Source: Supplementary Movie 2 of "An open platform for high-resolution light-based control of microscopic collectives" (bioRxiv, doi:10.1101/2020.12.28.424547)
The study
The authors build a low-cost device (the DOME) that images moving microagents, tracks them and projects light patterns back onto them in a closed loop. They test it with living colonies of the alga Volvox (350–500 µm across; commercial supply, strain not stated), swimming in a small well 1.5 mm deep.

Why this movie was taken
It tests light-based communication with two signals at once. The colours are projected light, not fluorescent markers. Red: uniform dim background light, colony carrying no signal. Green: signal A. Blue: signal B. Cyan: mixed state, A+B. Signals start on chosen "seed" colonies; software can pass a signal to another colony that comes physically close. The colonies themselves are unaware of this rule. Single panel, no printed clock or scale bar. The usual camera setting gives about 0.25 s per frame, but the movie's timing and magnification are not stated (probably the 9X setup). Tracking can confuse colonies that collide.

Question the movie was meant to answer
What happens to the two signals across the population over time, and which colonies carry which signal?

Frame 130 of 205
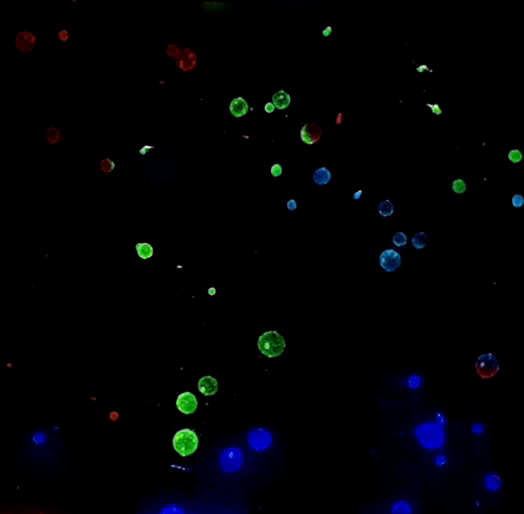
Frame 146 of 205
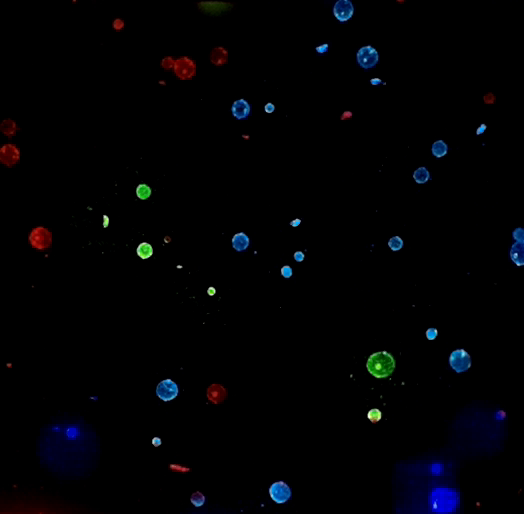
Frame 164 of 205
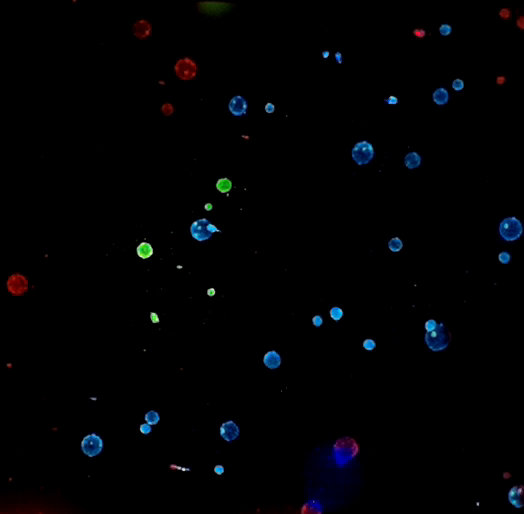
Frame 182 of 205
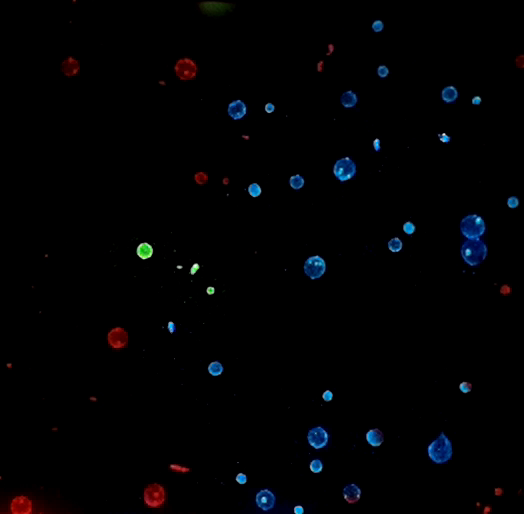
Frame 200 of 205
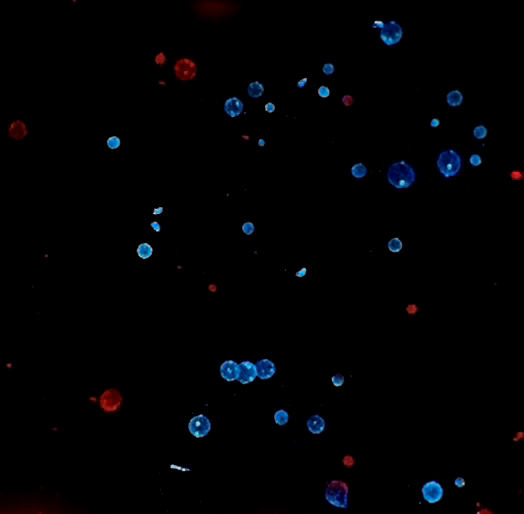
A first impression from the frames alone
A misshapen large colony swims repeated tight clockwise circles. Linked by eye across the contact sheets, one large body goes round a closed path about four of its own diameters wide: down and back along the lower edge (frames 135-155), up (160-168), across and down (172-184), then back along the edge and up again (188-205). This is more than one and a half laps, with a lap taking roughly 45-50 frames. In frames 180-205 it is teardrop-shaped rather than round. It circles while B, while mostly unlit and while A+B, so no particular signal seems to be needed. An uneven coat of flagella or a lopsided shape would give off-axis thrust and torque, so this may be a damaged, hatching or malformed spheroid whose defect shows in its track. A large pear-shaped unlit body in the same region also turns clockwise in frames 62-91 and could be the same colony, but the crowded cluster hides the link. The notes do not mention the circling.

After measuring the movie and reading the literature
Teardrop-shaped Volvox colony keeps swimming in clockwise loops
One Volvox colony with a pointed tail swims about three clockwise loops through the whole movie with its tail behind, while most tracked colonies around it turn weakly the other way; whether the odd shape causes the looping is not shown.

What is missing comes first. Some non-teardrop tracks also show large net turns: two in this movie (398 and 349 degrees clockwise) and a few in movies 1, 3 and 4. They were not checked by eye and may be tracking errors. Depth was not recorded, and there is no second teardrop. So the looping is seen; its cause is not.

A healthy Volvox swims forward while spinning about its front-back axis, and the spin averages out small imbalances in its flagellar coat (the averaging is inference). One colony here does otherwise. It is drawn out at the rear into a point and goes round clockwise.

The first reader caught the later part. The body can be followed from frame 1 and turns 1155 degrees, 3.2 laps, in 205 frames. Laps take 86, 63 and 42 frames at mean radii of 76, 35 and 53 px. The sense of turning is fixed; the tightness is not. The pear-shaped body noted in frames 62-91 is this colony with a small one stuck to it. The path through the crowd was linked by hand, but a full lap lies on either side of it.

The shape is real: outline ratio 1.33, against at most 1.24 in 42 other tracks. The point trails about 20 degrees off the rear, on the outer side, with the same mean early (42 frames, very steady) and late (24 frames, scattered, with some outlines far off).

No projected signal is needed: the first lap was swum unlit, and about 218 degrees of it before any contact was seen. Bulk swirl is unlikely. In 100-px stretches this colony turns clockwise in 10 of 10 (four largely hand-linked), by 51 to 155 degrees; 99 stretches of other colonies have a median of -21, and 6% reach +60.

A built-in asymmetry is the best explanation (about 60%). Steering by the glass wall (25%) and an ordinary strong turner that happens to be misshapen (10%) remain. Damage, hatching and faulty development cannot be told apart. The more novel reading, a colony that has lost its free roll, is not excluded, but the test for roll did not separate it from controls.

The paper shows the body unmarked in Figure 2d and mentions neither shape nor circling. The nearest paper opened is on Gonium, where unbalanced forces bend the path into a helix. What is left as new is one Volvox looping in one sense: a clear, modest, single case.

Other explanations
1. Wall effect: a spinning body near the glass is steered sideways, the shape or height setting the sense. About 25%. For: shallow well, depth not recorded. Against: most neighbours turn the other way, which does not exclude it for a differently shaped or placed body.
2. An ordinary strong turner that happens to be misshapen. About 10%. For: the unverified large turns of other tracks. Against: 10 of 10 windows clockwise over the whole movie.
3. Bulk swirl or local vortex. Under 5%: median turn of other tracks is opposite in sign.
4. Steering by projected light. Under 5%: first lap unlit under uniform red. Light could still alter speed.
Separate question, identity: about 7% that the link through frames 88-125 is wrong. The teardrop outline reappears when the cluster is briefly unlit (frames 101, 112, 113). Without that link there is still one full lap before frame 88 (368 degrees) and one full lap from 150 to 192 (355 degrees).
Two overlapping colonies: rejected for the tail, which moves with the body in frames 1-47 and 177-205. A small colony does adhere in about frames 50-88; the 'pear-shaped body' of 62-91 is the teardrop plus this passenger.

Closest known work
Nearest opened: PMC7616084 (Gonium motility and phototaxis; passages read). Same: unbalanced forces around a volvocine colony bend its swimming path. Different: a flat 16-cell colony that spins and follows a helix with a straight mean direction. Left as new: one misshapen Volvox in repeated flat loops of one handedness.
PMC5070036 (Squirmers with swirl; passages read): normal Volvox swims in a constant direction and spins about its axis; no misshapen colonies in the passages read.
PMC2920248 (V. rousseletii phototaxis; passages read): swims along and spins about its axis, one turn per 1-3 s; no circling in the passages read.
PMC10811512 (Anthrobots; not opened, abstract extract): ciliated spheroids whose motility includes tight loops; different organism.
PMC8479359 (L-shaped versus spherical swimmers; not opened, abstract extract): asymmetric swimmers in general.
That lopsided self-propelled bodies circle is established knowledge. No report of a circling teardrop Volvox turned up in the searches, which cover titles and abstracts only.

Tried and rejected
Fully automatic tracking failed at contacts and in blue glare; hand waypoints were used. The first all-colony tracker gave false huge turns for near-stationary bodies (for example 5387 degrees), so windows were limited to moving bodies and 100 px of path. Control tracks 69-128 (398 degrees) and 77-131 (349 degrees) in a check, and the large turns in movies 1, 3 and 4 in a check, were not checked by eye, so I do not claim that round colonies never loop. Axial-roll texture test: not discriminating. A brighter right-hand rim suggested by aligned crops was not consistent when measured (61% and 69% of frames). 'About four diameters' and '45-50 frames per lap' rejected as general values.

